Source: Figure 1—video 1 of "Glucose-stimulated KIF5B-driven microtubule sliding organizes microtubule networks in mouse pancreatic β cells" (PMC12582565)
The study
The authors ask how the microtubule network of insulin-secreting β cells is organised, and test whether the motor protein kinesin-1 KIF5B moves existing microtubules. They use the mouse insulinoma line MIN6 and mouse islets.

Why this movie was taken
It is a photobleaching test for microtubule movement. Live MIN6 cells express mEmerald-tubulin, which labels microtubules, shown in inverted grayscale (dark = fluorescent). Three panels, left to right: scrambled control shRNA, KIF5B shRNA 1, KIF5B shRNA 2 (two different sequences targeting KIF5B). Two large regions of each cell were bleached, leaving an unbleached band between them; cyan lines mark the edges of the bleached areas. The small inset in each panel appears to be a wider view of the same cell (not explained in the caption). Spinning disk confocal, maximum projections of a thin layer (about 1 µm) at the bottom of the cell. A pre-bleach frame comes first, then about 5 min after bleaching, one frame per 10 s; clock in minutes:seconds. Scale bar 5 µm.

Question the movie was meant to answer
After bleaching, do fluorescent microtubules from the unbleached band enter the bleached areas, and does this differ between the three conditions?

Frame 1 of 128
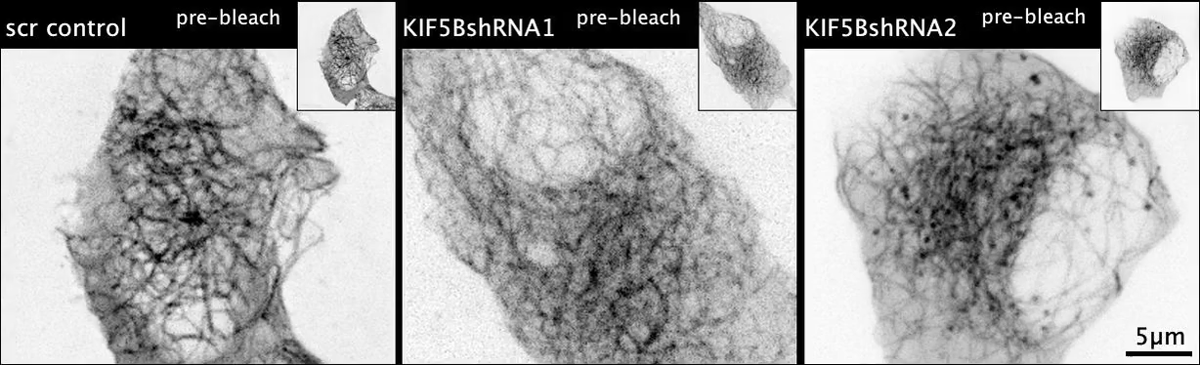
These insulin-secreting MIN6 cells are filled by a mesh of microtubules, polymers of tubulin here carrying mEmerald-tubulin. In β cells, other work shows that most microtubules start at the Golgi rather than at one centrosome, are unusually long-lived, and form a tangled network that insulin granules ride on and are held back by [PMC9305484]. Kinesin-1 KIF5B hauls cargo toward microtubule plus ends. Its heavy chain also has a second, ATP-independent microtubule-binding site in the tail, so it is thought to carry one microtubule along another and slide them, the carried one moving minus end first [PMC4739764]. Bleaching tests this: marked polymer that leaves the unbleached band must have moved or grown out of it, and sliding should carry existing, already fluorescent segments.

All three networks are still fully labelled and unperturbed by light. Each cell has a paler area, probably the nucleus, crossed by fewer microtubules: thick curved ones in the control, thin ones in both KIF5B-depleted cells. The control has curved, crossing microtubules elsewhere with a dense knot centrally; the depleted cells pack a finer mesh beside the pale area. The shRNA 2 periphery looks sparse, but mainly on the side the pale area occupies. That could reflect failure to move microtubules outward or simply where the nucleus sits, and one cell each, differing in shape, cannot decide. The compact puncta in the shRNA 2 cell are unidentified, perhaps tubulin aggregates or microtubules seen end-on. A still frame says nothing yet about motion.

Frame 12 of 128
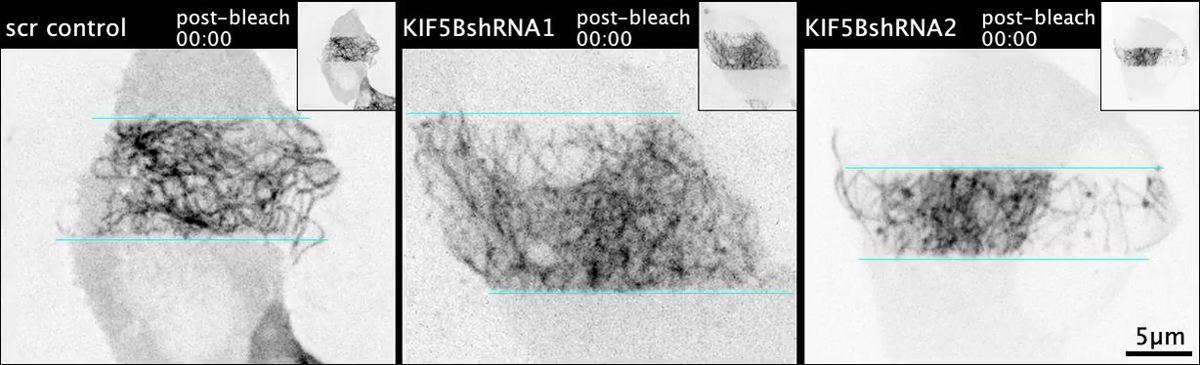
The laser has destroyed the mEmerald signal on either side of a central band in each cell, but the microtubules there have probably survived unseen, because bleaching a fluorophore need not break the polymer. The network therefore now carries positional marks: bright lattice in the band, dark lattice or none outside.

A pale, structureless haze remains in the bleached cytoplasm, clearest in the control, probably soluble tubulin mixing by diffusion within seconds plus residual fluorescence. Plus ends growing from this largely bleached pool should be dim, so a bright filament appearing outside the band would more likely be older polymer that was moved.

This is the zero point, so no movement can be claimed. A few filaments already overstep the edges, in a spur at one margin of the control cell and along one margin of the shRNA 2 cell; these are baseline. The control also touches a process that kept its label with a sharp border, so it probably belongs to an unbleached neighbour; filaments on that side need not come from the band. The bands also differ in height, about 9 µm in the control, 13.5 in shRNA 1 and 7 in shRNA 2, and in microtubule density, so filament supply at the edges is unequal.

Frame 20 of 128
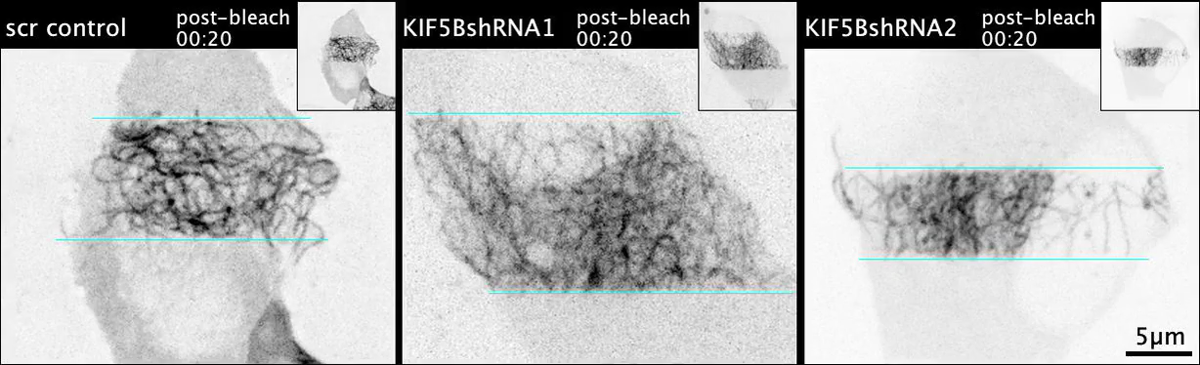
The control cell's microtubules are already rearranging inside the band. Within 20 s, dense bundles near its centre loosen and re-form, loops open and close, and filaments change curvature between successive frames. Bending and shifting this fast suggests force on existing polymer, probably from motors, though microtubules moving in and out of the thin imaged layer could contribute.

Export has barely begun. A few short tips poke past the control's upper edge and one crosses its lower edge. The shRNA 2 cell also has short tips at its upper edge, and its sparse peripheral microtubules shift, so depleted cells are not frozen. The shRNA 1 mesh changes more subtly, with no clear exit. Such short protrusions fit either sliding or plus-end growth, and do not yet separate the conditions.

In the control, the bleached cytoplasm darkens around a paler, probably nuclear, area, consistent with unbleached soluble tubulin diffusing in. Newly grown ends may therefore carry some label.

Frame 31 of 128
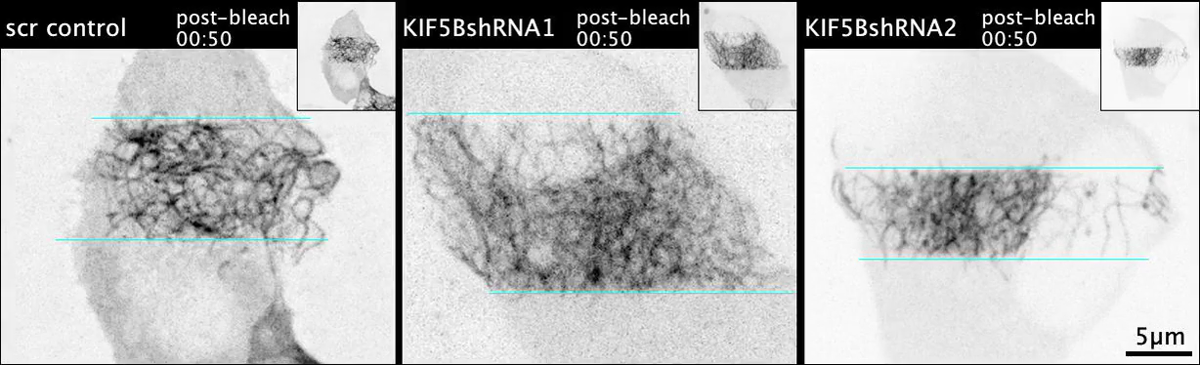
The control cell now has microtubules beyond its marked band. A filament at the cell margin that barely crossed the lower edge at 20 s reaches about 2.4 µm past it by 40 s, advancing about 1.5 µm in the last 10 s, and a fainter strand continues beyond it at 50 s. That burst, roughly 0.15 µm/s, is slower than kinesin usually walks but within the range for plus-end growth, so speed alone cannot tell sliding from polymerization; the strand also runs toward the labelled neighbour, which may contribute. More suggestive is a short streak that appears 1.5–2 µm out at 40 s and is a small curved segment by 50 s, with no visible link to the band: that would fit transported polymer, although its connection could lie outside the imaged layer. Inside the band, loops and bundles keep rearranging, as expected if motors are pulling on a tangled network.

The shRNA 2 cell exports comparably so far. One thin filament stands about 2.3 µm past its upper edge at 40 s and is mostly gone by 50 s, and a straight one slants about 1.6 µm past the lower edge at 50 s. The shRNA 1 mesh shifts without clear exit. Export in the first minute therefore does not separate control from depletion; residual KIF5B, other motors or growth could supply the shRNA 2 filaments.

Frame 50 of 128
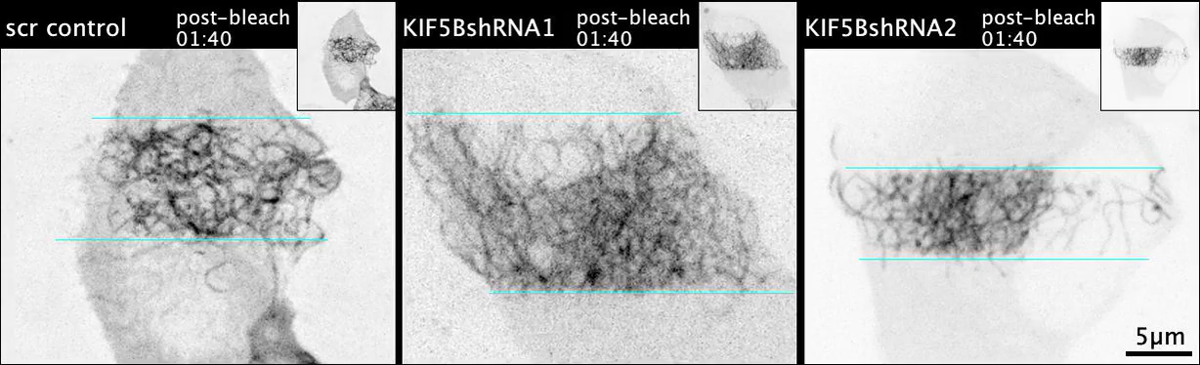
The control cell now holds a fluorescent microtubule segment well outside its marked band. The small curve seen at 50 s lengthens by about 2 µm into a C by 70 s, roughly 0.1 µm/s, with no visible link to the band. Its near end stays about 1–2 µm from the edge while the far end extends to nearly 4 µm. A sliding segment should move its near end too, so this step looks more like growth at the far end, or polymer entering the imaged layer, than like transport. The C then stays at a similar position, still bending. Microtubules are stiff, so a curve of roughly 1 µm radius implies force or anchoring, as when motors push a filament held at some point. Inside the band, bundles keep reorganizing, although one small loop near the upper edge persists from 60 s. The margin strand now bridges to the labelled neighbour, so its origin is uncertain.

Fine, faint filaments also emerge in the control's bleached cytoplasm, possibly dark microtubules gaining label by tubulin exchange or growth; these should not count as export.

The shRNA 2 cell keeps connected filaments up to about 1.5 µm past its edges. At its margin a microtubule curls into a ring about 1.2 µm across by 1:20, so strong bending force persists after depletion. The shRNA 1 mesh shifts locally without clear exit.

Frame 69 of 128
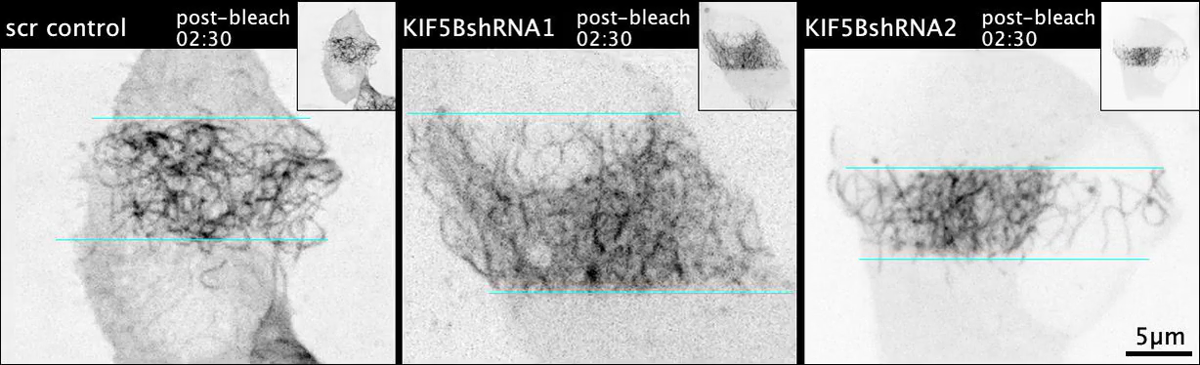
The control cell keeps sending microtubules out of its band, but not all of them stay in view. At the upper edge, a short tip about 1.3 µm out at 2:10 becomes a curved filament about 3 µm beyond the edge at 2:20, then all but its base is largely lost at 2:30. Growth followed by rapid shortening could do this, as could a motor pushing the filament out before it buckles back or leaves the imaged layer, so this is weak evidence for sliding. Below the lower edge, the C-shaped segment narrows into a hook: a curve occupies the same place in every frame, 1–2 to about 4 µm from the band, so it is probably one microtubule being bent rather than carried away. Inside the band, the loop at the cell margin opens and the lower ring of bundles loosens, so force on the network is probably sustained.

The shRNA 2 cell now has a thin, connected filament reaching about 2.5 µm past its lower edge by 2:20, close to the control's upper filament, and a compact punctum lies outside the other edge. Its marginal ring persists and widens. In shRNA 1, a bright short end starts to cross one edge by 2:30. Depletion therefore does not abolish exit; so far the control differs more in how many filaments lie outside and how strongly they bend.

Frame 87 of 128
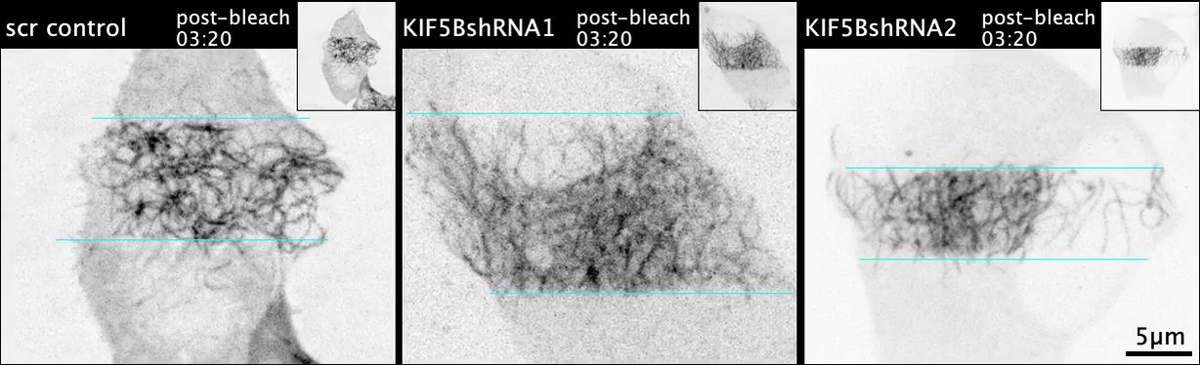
The control cell keeps microtubules in the bleached cytoplasm while its band continues to churn. The upper filament that seemed lost at 2:30 is back at 2:40 as a curve reaching about 3 µm beyond the edge, then grows fainter but remains traceable to 3:20. Dipping out of the thin imaged layer explains a return along a similar path better than rapid shortening and regrowth. Below the band, the hooked segment stays nearly in place, so polymer outside the band may be pausing or anchored. Within the band, rings about 1–2 µm across appear and disperse within tens of seconds, consistent with continuing motor force on crosslinked or tangled microtubules.

The shRNA 2 cell still bends its microtubules: its marginal ring is now about 1.7 µm wide, and one wavy, connected filament stays about 2–2.5 µm past the lower edge. Its punctum jumps about 1.4 µm between 3:00 and 3:10, as a motor-carried particle might; being unidentified, it is not evidence of microtubule export. The shRNA 1 cell now shows an exit: a bright, short segment pushes about 1 µm past the upper edge near the cell margin from 2:40 and looks detached at 3:00. Export continues after depletion, but these filaments are fewer and less mobile than the control's.

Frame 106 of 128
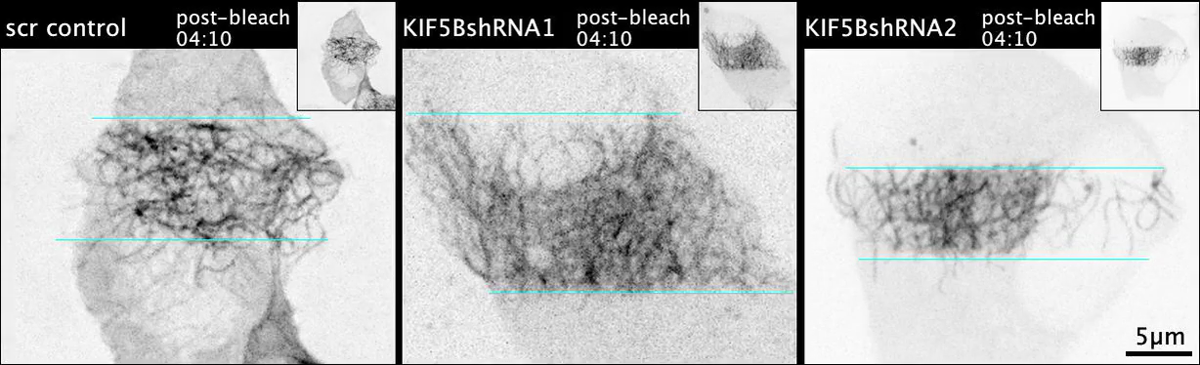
The control cell now pushes a microtubule out of its band side-on, which tip growth explains poorly. A curved filament rises past the upper edge at 3:30, is fainter at 3:40, and by 3:50 is an arch that bows over 1 µm into bleached cytoplasm and bends back toward the band. The arch spans roughly 3 µm at 4:00 and fades by 4:10. A filament pinned at two points and compressed or fed lengthwise by motors would buckle this way, although a growing tip that curves back, or a filament shifting in the thin imaged layer, remains possible.

Below the band, the hooked segment flexes from C to S-like while staying about 2–4 µm out, so it is probably tethered and under force rather than travelling. Nearby faint filaments, one reaching back to the edge, now make its separation from the band less certain.

The shRNA 2 cell keeps its marginal ring and a connected filament about 2.5 µm past the lower edge, which sways without lengthening further. In shRNA 1 a thin filament extends from the upper edge over the paler, probably nuclear, area from 3:50, reaching about 2 µm by 4:00, and the short segment near the margin remains outside. Slow extension therefore continues after depletion, and growth could explain it; neither depleted cell shows a side-on arch like the control's.

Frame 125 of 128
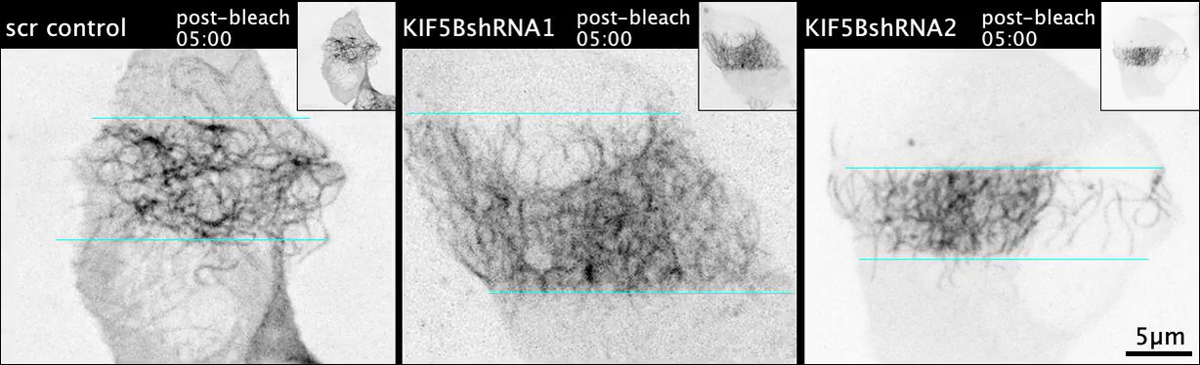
By five minutes the control cell still has microtubules several micrometres outside its band, while its band remains recognizable: individual filaments leave, but the network does not disperse. Above the upper edge, wavy filaments are traceable from 4:20, loop out to nearly 4 µm by 4:30 and lie at the limit of the enlarged view by 5:00. They are faint, so growth or label exchange with recovering soluble tubulin may contribute. The brighter hook below keeps flexing about 2–4 µm out, still probably tethered. At the cell margin a labelled strand continuous with the neighbour thickens until it meets the band; it is probably the neighbour advancing, not export. Within the band, a bundle near the upper edge and a curved one near the lower edge persist for all 50 s while thinner filaments between them shift; crosslinking or anchoring may hold those bundles.

The shRNA 2 cell holds two wavy, connected filaments about 2–2.5 µm past its lower edge, and its marginal ring is about 2 µm wide. In shRNA 1 the thin filament stays about 2 µm past the upper edge and the short segment near the margin drifts to about 1.5 µm. Exit is reduced, not absent, after depletion, and the depleted meshes rearrange more slowly than the control's. This supports KIF5B driving much of the movement, probably by sliding. With one cell per condition and unequal filament supply at the edges, it remains suggestive and cannot exclude growth.

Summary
MIN6 β cells hold a tangled microtubule mesh. KIF5B could move existing polymer through it by gripping one microtubule with its tail while walking along another. Bleaching leaves one marked band per cell.

In the control, bundles rearrange by 0:20. A curved segment with no visible link to the band appears by 0:50, lengthens at its far end to about 4 µm out by 1:10, then flexes in place until 5:00. From 2:20 filaments reach about 3 µm past the upper edge, an arch bows out at 3:50–4:00, and faint wavy filaments reach about 4 µm from 4:20–5:00. The band persists, so a subset leaves while the network stays connected.

The depleted cells are slower, not frozen. In shRNA 2, filaments stand 1.6–2.3 µm out by 0:40–0:50 and about 2.5 µm out from 2:20, all apparently connected to the band, and a marginal microtubule curls into a ring. In shRNA 1, a short segment exits from 2:40 and a thin filament reaches about 2 µm from 4:00. Inside the bands, the control pattern changes fastest: its correlation with itself 50 s later is about 0.5, against about 0.7 in both depleted cells. KIF5B loss therefore goes with slower remodelling of the whole mesh as well as less export.

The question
Yes: control microtubules enter the bleached areas, and they reach farther and bend more than in either depleted cell. The difference is one of degree. Late in the movie roughly 9 µm of traceable filament lies beyond the control's upper edge, about 6 µm beyond shRNA 2's busier edge and about 2 µm beyond either shRNA 1 edge, though shRNA 1 is noisier and edge supply differs. The clearest frames are 50 (1:40), 87 (3:20) and 125 (5:00), compared with frame 20; the arch at 3:50–4:00 best suggests pushing.

The cause is only partly answered. Agreement between two shRNAs in export and mesh speed supports KIF5B-driven sliding. In the study's dominant-negative photobleaching movie, the KIFDNwt mesh hardly changes (correlation about 0.93 after 50 s) beside a moving control (about 0.6), but the mutant-construct cell lies between (about 0.8), so cells vary widely. Here there is one cell per condition, the imaged layer is thin, a labelled neighbour touches the control, and growth incorporating labelled tubulin remains possible.

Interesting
1. The control's hooked segment flexes about 2–4 µm outside the band from 0:50 to 5:00 without travelling on. It may be tethered to dark microtubules or cortex while motors push it. Confidence is moderate: it can be followed frame to frame, but faint filaments touch it late and its first lengthening could be growth. Because kinesin-1 slides microtubules minus end first [PMC4739764], labelling plus ends with EB3 and minus ends with CAMSAP would show which end leads.

2. Faint filaments reappear in the control's bleached cytoplasm by 1:40–5:00, with few in the depleted cells. KIF5B loss may also reduce microtubule growth or turnover, or labelled tubulin and brightness may differ between cells. Confidence is low. EB3 comet imaging, and bleaching after low-dose paclitaxel or nocodazole to suppress plus-end dynamics, would separate growth from transport.

3. A microtubule at the shRNA 2 margin closes into a ring by about 1:10 and widens from roughly 1.2 to 2 µm by 5:00. Growth against the membrane, dynein or residual KIF5B could feed it. The ring is clear; its cause is a guess. Dynein inhibition in KIF5B-knockout cells, with the cell edge labelled, would test this.

